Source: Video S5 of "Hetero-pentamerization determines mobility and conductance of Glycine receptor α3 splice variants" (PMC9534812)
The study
The authors express fluorescently tagged glycine receptor α3, a five-subunit chloride channel with a long (L) and a short (K) splice variant, in HEK293 cells. They use quantitative microscopy and patch clamp to study how the receptors move, assemble and conduct.

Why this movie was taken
Videos S3-S5 compare masking procedures for temporal image correlation spectroscopy (TICS), which estimates diffusion from intensity fluctuations over time. This one should be the dynamic mask, recalculated for every frame; S3 is the whole cell and S4 a static mask. A live cell at room temperature is imaged by TIRF, which excites molecules within about 200 nm of the bottom membrane. Grey shows eGFP-tagged receptor, probably the L variant (not stated for the movie). Red overlay appears to mark pixels left out of the analysis: outside the cell, and bright regions above an intensity threshold. Single panel, 400 frames; the methods give 80 ms per frame, about 32 s in total. Scale bar probably 10 µm; no clock is printed.

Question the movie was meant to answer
Which parts of the cell membrane are kept or excluded by a mask calculated frame by frame, and how does this selection behave over time?

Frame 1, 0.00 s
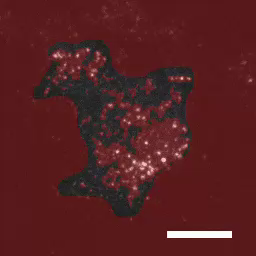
The cell is a transfected HEK293 cell lying flat on glass, its lower membrane carrying eGFP-tagged glycine receptor α3. Five subunits assemble in the ER around a chloride pore, and vesicles carry the receptors to the surface, where they diffuse, cluster or are taken back in. The L variant has an extra segment in its large intracellular loop that is known from other work to promote clustering. TICS reads diffusion from how fast fluorescence fluctuates as receptors cross each pixel, so bright, slow or actively transported structures can swamp the signal from freely moving receptors.

Receptor is unevenly spread at the start. Dim, fairly even signal fills the peripheral lobes and the gaps between clusters, probably dispersed receptor in the membrane, and the mask keeps these areas. It excludes compact puncta, crowded in one lobe and along one flank, plus a broad hazy patch around many of them. The puncta could be surface clusters or vesicles just above the membrane; the haze may be receptor-rich ER or membrane pressed closer to the glass. In one corner lobe, puncta line up in a row, perhaps along a cytoskeletal track or membrane fold. A single frame cannot tell which of these structures move.

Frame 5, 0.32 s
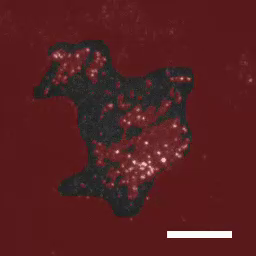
The brightest receptor assemblies hold still while the moderately bright signal around them falls below threshold. The large puncta along the flank, those in the upper lobe and the row in the corner lobe all keep their positions, as expected for anchored clusters or docked vesicles. No punctum visibly travels along the row, although a third of a second is too short to rule out slow transport.

The excluded share of the cell drops from about 48% to 44%. Several faint patches in the cell's middle and upper part shrink or rejoin the analysed membrane, while excluded haze fills part of the gap between two crowded regions. The net loss, with the puncta also starting to dim, suggests early eGFP bleaching against the threshold. The local gains need another source: receptors diffusing at 0.1 µm²/s, a value reported for this receptor in HEK cells (PMC7066057), would cover roughly 0.4 µm, enough to alter local counts, and photon noise would do the same. These changes need not mean that clusters dissolve or form.

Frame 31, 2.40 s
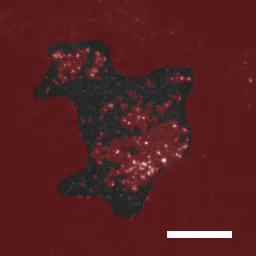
The brightest receptor assemblies stay anchored while some small ones change beside them. The large flank puncta, the brightest in the upper lobe and the row remain within about 0.2 µm. Free diffusion at 0.1 µm²/s would have carried them nearly 1 µm, and motor transport usually further, so the row is not showing fast traffic along a track. Tethered surface clusters or docked vesicles fit better. In the upper lobe, however, a small punctum appears about 0.8 µm from a fixed one by 0.96 s. Between the flank's bright puncta and the central cluster, another brightens about threefold from roughly 1.4 s without leaving its site. Vesicles nearing the membrane or small clusters drifting together could do this.

The haze loses ground: the excluded share falls from 44% to 41%, and the unsaturated puncta dim by about a tenth from the start, so bleaching probably contributes. Bridges between the central cluster and the flank form, break and re-form within a few tenths of a second. Receptors there probably sit near the threshold density, where diffusion or photon noise tips pixels either way. The mask thus removes the bright assemblies steadily, but samples these borders only intermittently.

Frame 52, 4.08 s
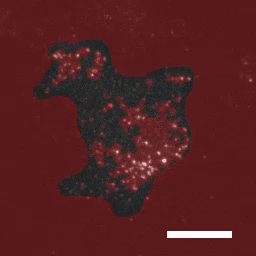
The hazy receptor signal thins at one site and strengthens at another while the bright puncta stay put. Haze drains from the base of the arm reaching toward the cell's opposite edge: small holes widen and merge from about 3 s, until an open gap cuts in beside the arm's punctum. Meanwhile the haze between the central cluster and the flank, patchy at 2.40 s, becomes more continuous. Loss on one side with gain on the other is not what bleaching or a uniform threshold change alone would give.

Borders move by 1–3 µm, whereas diffusion at 0.1 µm²/s gives about 0.8 µm. The haze is only slightly brighter than the dim membrane around it, however, so a small change in receptor density can shift a threshold contour much further than receptors travel. The punctum beside the new gap dims only slightly, so local membrane lift-off is less likely. In the upper lobe the small punctum beside a fixed one stays close to it. The mask follows a shallow density border rather than the movement of a defined structure.

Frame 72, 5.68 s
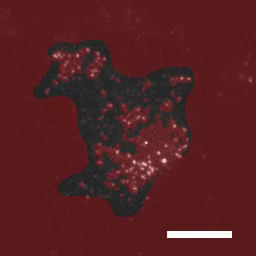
The haze border keeps switching around anchored puncta while one small assembly moves. In the upper lobe, the small punctum beside a fixed one, near the same spot until about 3.8 s, starts to swing around it at 0.4–0.9 µm distance from about 4.3 s. Free diffusion at 0.1 µm²/s would cover about 0.8 µm in this interval, so a small tethered vesicle or loosely held cluster is plausible. The large flank puncta and those in the central cluster stay put.

A tongue of haze reaches about 2 µm into the gap by 4.32 s and divides it into two pockets. Diffusion would cover only about 0.3 µm in that quarter second, and ER tubules in COS-7 cells grow at about 1 µm/s (PMC11494354), so receptor already along the tongue probably crossed the threshold. From about 5.4 s the haze between the central cluster and the flank breaks up, and by 5.68 s the cluster is detached. Small openings beside the flank edge close over, so simple bleaching does not explain the pattern. The mask removes fixed and mobile puncta alike, while border membrane enters and leaves within fractions of a second, probably interrupting its fluctuation record.

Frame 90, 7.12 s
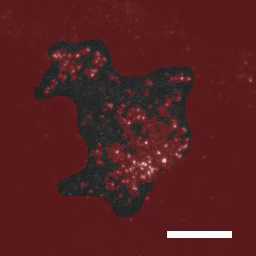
The hazy signal refills the space between the central cluster and the flank, so the detachment at 5.68 s was brief. Haze extends from the cluster and meets the flank at about 6.4–6.6 s. By 7.12 s it encloses a pocket roughly 2 µm across, at the site beneath the cluster where smaller gaps lay in the first seconds, while the gap in the arm shrinks to a small opening. Toward the corner lobe, separate islands elongate and reach the flank as a narrow strand.

The flank loses haze at the same time: small holes appear near its outer edge from about 6.2 s and are wider by 7.12 s. The bright puncta keep their places as haze comes and goes around them, so they are not being carried with it. The small upper-lobe punctum is the exception, passing to another side of its fixed neighbour by 6.7 s. The strands and loops resemble ER tubules, but a surface pool close to threshold gives the same pattern and nothing here reports ER. The mask now samples inside the flank while losing membrane it had just regained around the cluster.

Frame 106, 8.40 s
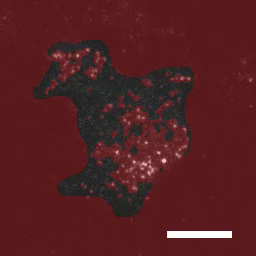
The hazy receptor signal keeps changing around anchored puncta, but some of its features now last longer than others. The pocket beside the central cluster keeps its place while its rim shifts, including a brief widening at 7.36 s. A hole this stable is unlikely to be photon noise alone; it could be a patch of membrane with less receptor or an opening in the ER beneath it. The arm joins the small islands near the cell's opposite edge by 7.36 s and stays joined, whereas its inner opening closes and reopens.

The strand toward the corner lobe separates from the flank by 7.52 s, and only a thin link is back at 8.40 s, so the join I described at 7.12 s was transient. Holes inside the flank also come and go, nearly filling at 8.16 s before reopening, so the mask samples there only intermittently. The large puncta stay fixed and excluded, consistent with tethered clusters or docked vesicles. In the upper lobe the small punctum still shifts by a few tenths of a micrometre around its fixed neighbour, so a minority of excluded assemblies is mobile.

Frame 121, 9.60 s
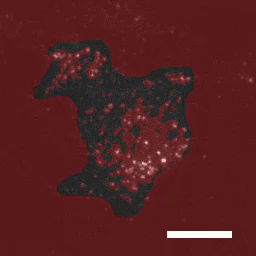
The hazy receptor pool consolidates between the central cluster and the flank while its margins rearrange around fixed puncta. Small openings there fill by about 9 s and stay mostly closed to 9.60 s, leaving the mask less membrane to sample. The pocket beside the cluster holds its position, although its rim opens around 8.64–8.96 s and reseals, which again favours a lasting local deficit of receptor over noise.

The arm toward the cell's opposite edge remains an open arch until 9.44 s, then encloses a pocket by 9.60 s. Closing a gap of 2 µm or more in 0.16 s is too fast for diffusion or usual ER tubule growth, so receptor already there probably crossed the threshold, through noise or slight movement in depth. The strand toward the corner lobe likewise loses its thin link and regains it by 9.60 s. Meanwhile, a sliver of the flank's outer margin drops below threshold and re-enters the analysis. Merging outlines therefore need not mean receptors have travelled.

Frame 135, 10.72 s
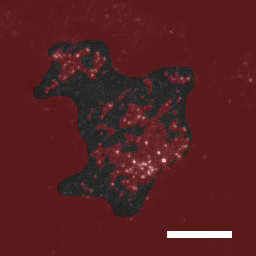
The hazy receptor pool withdraws from beside the central cluster while the cluster's puncta and those of the flank stay fixed. The long-lived pocket shrinks at 9.76 s, widens by 10.16 s, then opens toward the cell's opposite edge by 10.32 s and remains an open cleft about 3–4 µm long. A second opening nearer the flank also enlarges. The consolidation I described at 9.60 s therefore holds only on the pocket's far side, where haze still joins cluster to flank.

The arm's loop breaks by 10.00 s and its base is still open at 10.72 s, so that enclosure was brief. Toward the corner lobe, a straight strand of roughly 3 µm fades at its base, then rejoins the haze by 10.56 s along nearly its old path. Reuse of one path favours a persisting strand, perhaps an ER tubule or membrane ridge, moving around threshold rather than growing anew. The mask now samples more membrane around this cluster, but still excludes its puncta.

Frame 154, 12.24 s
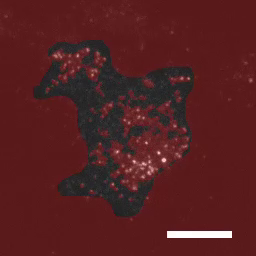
The hazy receptor pool thins between the central cluster and the flank, while the puncta of both stay in place. A broad sheet of haze still joined them at 10.72 s, but from about 11.5 s openings spread through it, and by 12.24 s only narrower, perforated strands remain. The cleft under the cluster closes briefly at 10.96 s, then reopens. Nearer the flank, the second opening shrinks but does not vanish, so uniform bleaching alone does not explain the pattern, though bleaching or a changing threshold may add to the loss.

The strand toward the corner lobe gains a side limb that encloses a pocket by 10.96 s. The loop breaks up around 11.8–12.0 s and partly re-forms, as a surface pool close to threshold could do. In the corner lobe, haze around the row shrinks from about 10.8 s, partly returns, and from about 11.7 s is mostly gone, leaving little but the fixed puncta excluded. The mask thus releases more membrane around immobile assemblies for analysis.

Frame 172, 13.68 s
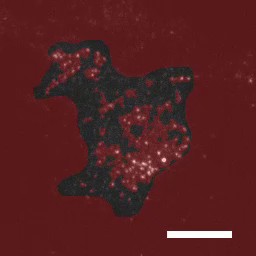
The hazy receptor pool refills the space between the central cluster and the flank, while the bright puncta in both stay fixed. By 12.48 s much of the perforated haze is continuous again, and it remains broad to 13.68 s although its outer border keeps changing. The thinning I described at 12.24 s was therefore brief and cannot be mainly bleaching, which would not reverse.

The cleft under the cluster is walled off again from about 12.7 s and ends as a rounded pocket roughly 2 µm across, close to its earlier place. Its return favours a lasting local deficit of receptor, perhaps a gap in the ER network or a receptor-poor membrane patch, with the rim hovering near threshold. Near the cell's opposite edge, haze joins separate groups of puncta by 13.20 s and still links them at 13.68 s, while openings beside the flank's outer puncta widen. The mask thus takes back membrane it had just released, but keeps sampling this pocket.

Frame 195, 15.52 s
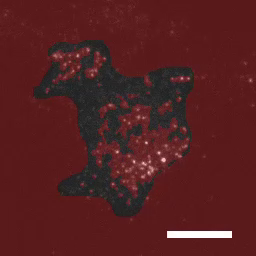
The hazy receptor pool draws back from the side of the central cluster facing the corner lobe, while the bright puncta in the cluster, flank and row stay fixed. Haze still fills this area at 14.32–14.56 s, but by 15.52 s its border has retreated about 2 µm, and the strand toward the corner lobe, detached for most of the interval, is a short island around its puncta. The haze therefore shrinks back to its immobile assemblies.

Haze persists nearer the flank, where several openings narrow or close, and a broken strand along the cell's opposite edge reaches the arm by 15.52 s. Gain and loss together again argue against bleaching alone and fit sliding ER or a surface pool near threshold. The pocket's rim opens at 14.56 s, reseals and reopens by 15.52 s, but the pocket itself stays, so the receptor deficit there outlasts its changing border. The mask samples this core repeatedly and its rim only intermittently.

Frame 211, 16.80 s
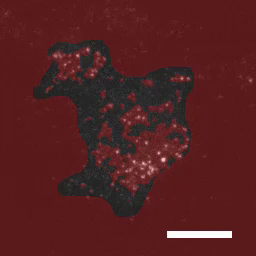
The haze's connection between the central cluster and the flank switches sides, while the puncta of both stay fixed. The bridge on the side facing the corner lobe narrows from 15.76 s and has parted by 16.40 s, so the pocket beside the cluster now opens that way. For single frames, including 16.16 and 16.40 s, no continuous haze joins cluster and flank at all. On the other side, a strand hanging from the cluster reaches the flank by 16.56 s and still joins it at 16.80 s. The pocket's core stays receptor-poor as its walls swap, which again suggests a lasting deficit there.

The strand toward the corner lobe links first to the flank, enclosing a pocket at 16.16 s, then to the cluster, and is free again by 16.80 s. The opposite-edge strand has already left the arm by 15.76 s, so that contact was brief. Partners that change between successive frames, 0.08 s apart, suit signal hovering at threshold better than growing ER tubules, which advance about 1 µm/s in COS-7 cells (PMC11494354), or net receptor transport. The mask samples the pocket's core, but these bridges only intermittently.

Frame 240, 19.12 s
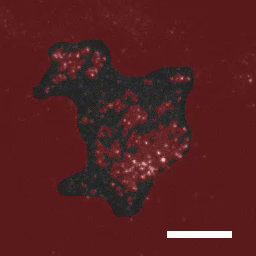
The hazy receptor pool between the central cluster and the flank thins to its lowest so far, separating into islands around fixed puncta. The strand hanging from the cluster loses the flank by 17.60 s. From about 17.9 to 18.6 s cluster and flank are apart in most frames, including an unbroken half second, before haze rejoins around 18.72 s and parts again at 19.12 s. The loss builds over several seconds in a consistent place, so unlike single-frame flicker it probably marks a real local fall in receptor density, though a small one. The pocket persists as part of this channel.

The arm still joins the flank at 16.80 s, but gaps at its base leave it detached by 19.12 s, with its bright punctum unmoved. Meanwhile, the flank's outer opening shrinks to small holes, and haze spreads between puncta above the arm from 17.92 s, so bleaching alone is a poor explanation. One island beside the arm fragments, nearly vanishes by 17.92 s, then returns in place as a ring, as signal near threshold would. The mask gains membrane between islands while excluding their anchored cores.

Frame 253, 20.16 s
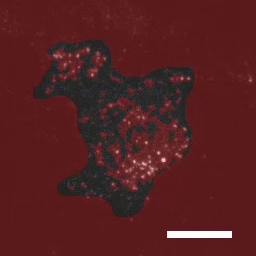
The hazy receptor pool reconnects the central cluster with the flank while the bright puncta in both stay fixed, so the separation at 19.12 s was brief. Haze touches across the channel within about 0.2–0.3 s, comes and goes, then forms a broader bridge on the side facing the corner lobe by 20.00–20.16 s. Diffusion at 0.1 µm²/s would cover only about 0.25 µm in 0.16 s, so receptor already in the gap probably crossed the threshold.

Receptor-poor membrane survives as pockets and ends as a curved cleft around a small group of puncta, again pointing to a lasting deficit with unstable walls. The cluster also gains an arched link to the strand above the arm from about 20.00 s. Meanwhile, the ring beside the arm shrinks to fragments and the strand toward the corner lobe breaks up around its fixed punctum. These opposite changes fit ER shifting in depth or a surface pool near threshold better than bleaching. The mask withdraws the channel it had just released, but keeps sampling its core.

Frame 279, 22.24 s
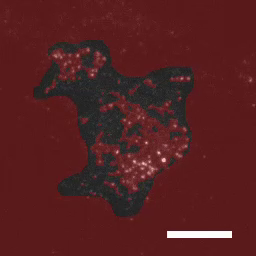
The hazy receptor signal thins under the central cluster, fills the familiar pocket, then broadens again, while the bright puncta of cluster and flank stay fixed. Cluster and flank part for single frames at about 20.3 and 20.5 s, and haze partly returns by 20.88 s. At about 21.0–21.3 s the pocket's core itself rises above threshold, while a row of small holes nearby leaves the cluster joined by narrow links. Receptor signal in the core climbs by nearly as much as usually separates haze from dim membrane, so the deficit there is long-lived but not permanent. Surface receptor spreading in, or receptor-bearing membrane approaching the glass, could fill it. By 22.24 s the bridge is broad and a smaller pocket has reopened.

The arm's fragments rejoin the flank, enclose a pocket of about 2 µm by about 21.4 s, break at 21.92 s and re-form as an open arch around the same fixed punctum. The strand above the arm likewise leaves the cluster and returns. Repeated use of the same sites suits receptor-rich membrane hovering near threshold. The mask keeps excluding the anchored assemblies, but samples their links, and for a moment the pocket too, only intermittently.

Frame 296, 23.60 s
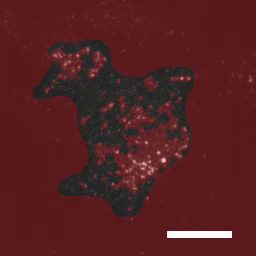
The hazy receptor pool again draws in around its anchored assemblies, and the central cluster all but parts from the flank. The broad bridge is largely intact at 22.48 s, but receptor signal falls first on the side facing the corner lobe. By 22.88–23.12 s a channel opens there, leaving a narrow link toward the opposite edge, which has thinned or broken by 23.60 s. The bright puncta on both sides stay fixed, so the clusters are not moving apart. The renewed receptor-poor gap lies where earlier pockets and clefts formed, supporting a local deficit with unstable walls.

Haze links elsewhere form as this one weakens: the corner-lobe strand reaches the flank by 23.36 s and still joins it at 23.60 s, while the arm's fragments regain contact around their fixed punctum by 23.12 s. ER strands shifting in depth, or surface receptor near threshold, could explain both better than bleaching alone. The mask regains membrane around the cluster but keeps excluding its puncta.

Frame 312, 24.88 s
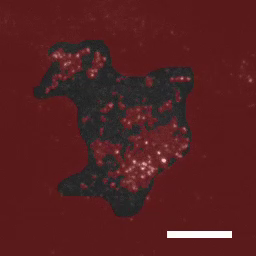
A small receptor assembly leaves its site between the central cluster and the flank's bright puncta. The punctum holds its place to about 24.0 s, elongates, fades, and from about 24.6 s a fainter one lies 0.6–0.7 µm away, while brighter neighbours do not move. Free diffusion at 0.1 µm²/s would take about a second to cover that distance, so a released small cluster could do this; a vesicle moving or leaving as another arrives would look the same. The mask excludes both sites, so this movement never enters the analysed membrane.

Around it, haze rejoins cluster and flank by 24.00–24.24 s, separates them for two tenths of a second from 24.32 s, and by 24.88 s leaves only a slender contact across the familiar receptor-poor gap. The corner-lobe strand loses the flank, while openings inside the flank fill, so bleaching alone is unlikely. A thin strand about 4 µm long appears above the arm by 23.84–24.00 s, then fragments. Growing this far in 0.24 s would need over 15 µm/s, far above usual ER tubules, so receptor already along that path probably crossed threshold.

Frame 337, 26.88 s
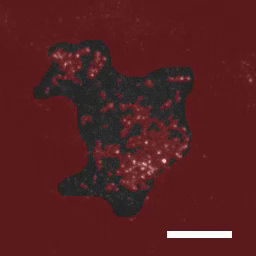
The central cluster regains its haze link to the flank while the bright puncta in both stay fixed, so its near-isolation at 24.88 s was brief. Haze first bridges on the side facing the corner lobe by 25.20 s, is nearly lost at 25.52 s, then broadens there and persists to 26.88 s. The receptor-poor pocket opens toward the opposite edge in between, but ends almost walled in at its familiar site, again suggesting a long-lived deficit with unstable walls. The small punctum displaced at about 24.6 s does not return: a fainter one drifts a few tenths of a micrometre further from the old site and stays near there to 26.88 s.

The consolidation I described in the flank and arm reverses: a gap of about 2 µm is open near the flank's outer puncta at 26.88 s, and the arm thins to a narrow cross around its fixed punctum. In the upper lobe, haze toward the tip breaks up, leaving a punctum separate. Opposite changes around fixed assemblies fit surface receptor near threshold better than bleaching alone. The mask samples membrane inside the flank while withdrawing the channel around the cluster.

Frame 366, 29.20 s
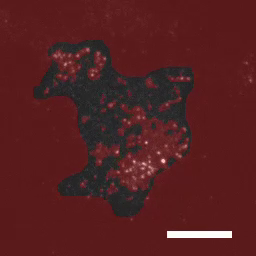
The hazy receptor pool nearly separates from the flank beneath the central cluster, then rejoins it, while the bright puncta in both stay within about 0.2 µm. The familiar pocket lengthens into a channel by 28.80 s, leaving a narrow link on the side facing the corner lobe. Haze bridges the channel broadly again by 29.20 s, but receptor-poor remnants persist at the same site, strengthening the case for a lasting deficit with unstable walls.

Elsewhere, the 2 µm gap near the flank's outer puncta shrinks to small holes, while the arm thickens around its fixed punctum but loses the flank by 29.20 s. The corner-lobe strand extends at 27.28 s, breaks, and is long again at 29.20 s along nearly its old path. That reuse suits a persistent ER strand or receptor-rich membrane hovering near threshold, rather than repeated growth. The mask keeps the anchored puncta excluded, but its selection of the haze around them has not settled even late in the recording.

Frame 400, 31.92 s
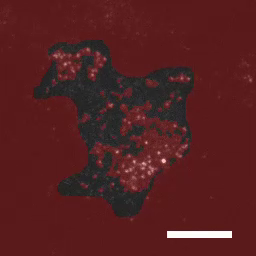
The haze border is still switching around fixed assemblies when the recording ends. The central cluster stays joined to the flank on the side facing the corner lobe, while the familiar receptor-poor pocket beside it changes from enclosed at 29.68 s to an open cleft by 31.92 s. The arm reconnects to the flank, enclosing a pocket by 30.56 s, and finishes as an arch around its puncta. The corner-lobe strand instead breaks into islands, its bright punctum unmoved.

Over about 32 s most bright puncta have moved by less than about 0.1 µm, as expected for tethered clusters or docked vesicles, and have dimmed by roughly a quarter, so bleaching is present. A few small ones moved, appeared or faded. Border membrane, excluded in 20–80% of frames and nearly a fifth of the cell, typically switches after about 0.16 s, which points to local receptor counts and photon noise at a threshold more than to a structure being remodelled. The dynamic mask therefore removes bright assemblies consistently and keeps most dim membrane, while breaking up the fluctuation records TICS needs along every border.

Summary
Glycine receptor α3 is a five-subunit chloride channel that assembles in the ER, reaches the surface in vesicles, and there diffuses, clusters or is taken back in. Over about 32 s the cell shows three receptor pools. Bright puncta in the flank, central cluster, upper lobe and corner-lobe row mostly move less than about 0.1 µm, as expected for tethered clusters or docked vesicles, and dim by roughly a quarter, so bleaching is present. A few small puncta are mobile: one shifts around a fixed neighbour in the upper lobe (about 1–9 s), and one near the flank leaves its site at about 24.0–24.6 s. Dim signal fills the lobes and gaps, probably dispersed surface receptor. A hazy intermediate pool, only slightly brighter, lies around the puncta. Its border switches within fractions of a second, as expected for receptor counts and photon noise near a threshold. Slower changes are small but probably real: haze between central cluster and flank thins most at about 17–19 s, with the cluster apart for half a second, then recovers by 29 s. Recovery argues against bleaching as its main cause. Nothing here reports ER.

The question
The mask keeps most dim membrane in the peripheral lobes and between clusters, and consistently excludes the bright puncta, mobile ones included, with much of the haze around them. The excluded share falls from about 48% to 41% of the cell in the first 2.4 s, probably helped by early bleaching, then stays near 39%. The cell's outline hardly changes. About 18% of the cell is border membrane excluded in 20–80% of frames, and half its uninterrupted stretches last 0.16 s or less; its state is nearly unpredictable after 1–2 s. Only about a sixth of the cell is kept in every frame. In the paper's static-mask recording of the same cell the selection stays fixed. The dynamic selection never settles, which probably breaks up pixel records. The movie gives no diffusion coefficients, so it cannot show whether this improves TICS.

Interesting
1. The pocket beside the central cluster stays receptor-poor for most of the movie. Its core is analysed in about 60% of frames in the first 4 s and about 90% later, except around 21 s, when it fills and reopens. It could be a membrane domain that excludes receptor, lifted membrane or an ER gap. I am fairly sure it is long-lived, but unsure of the cause. Imaging an ER marker and a membrane dye together would separate these.

2. Puncta in the corner lobe keep a straight row about 2.5–3 µm long throughout. They may sit along a cytoskeletal filament or membrane fold. The row is clear; its scaffold is a guess. Actin and microtubule labels, followed by latrunculin or nocodazole, would test it.

3. A few small puncta move 0.4–1 µm beside fixed neighbours. They could be vesicles or small, loosely held surface clusters. The changes of place are clear, but whether one particle travels or one leaves as another arrives is not. Surface labelling with an anti-GFP nanobody, if the tag is extracellular, and single-particle tracking would tell.

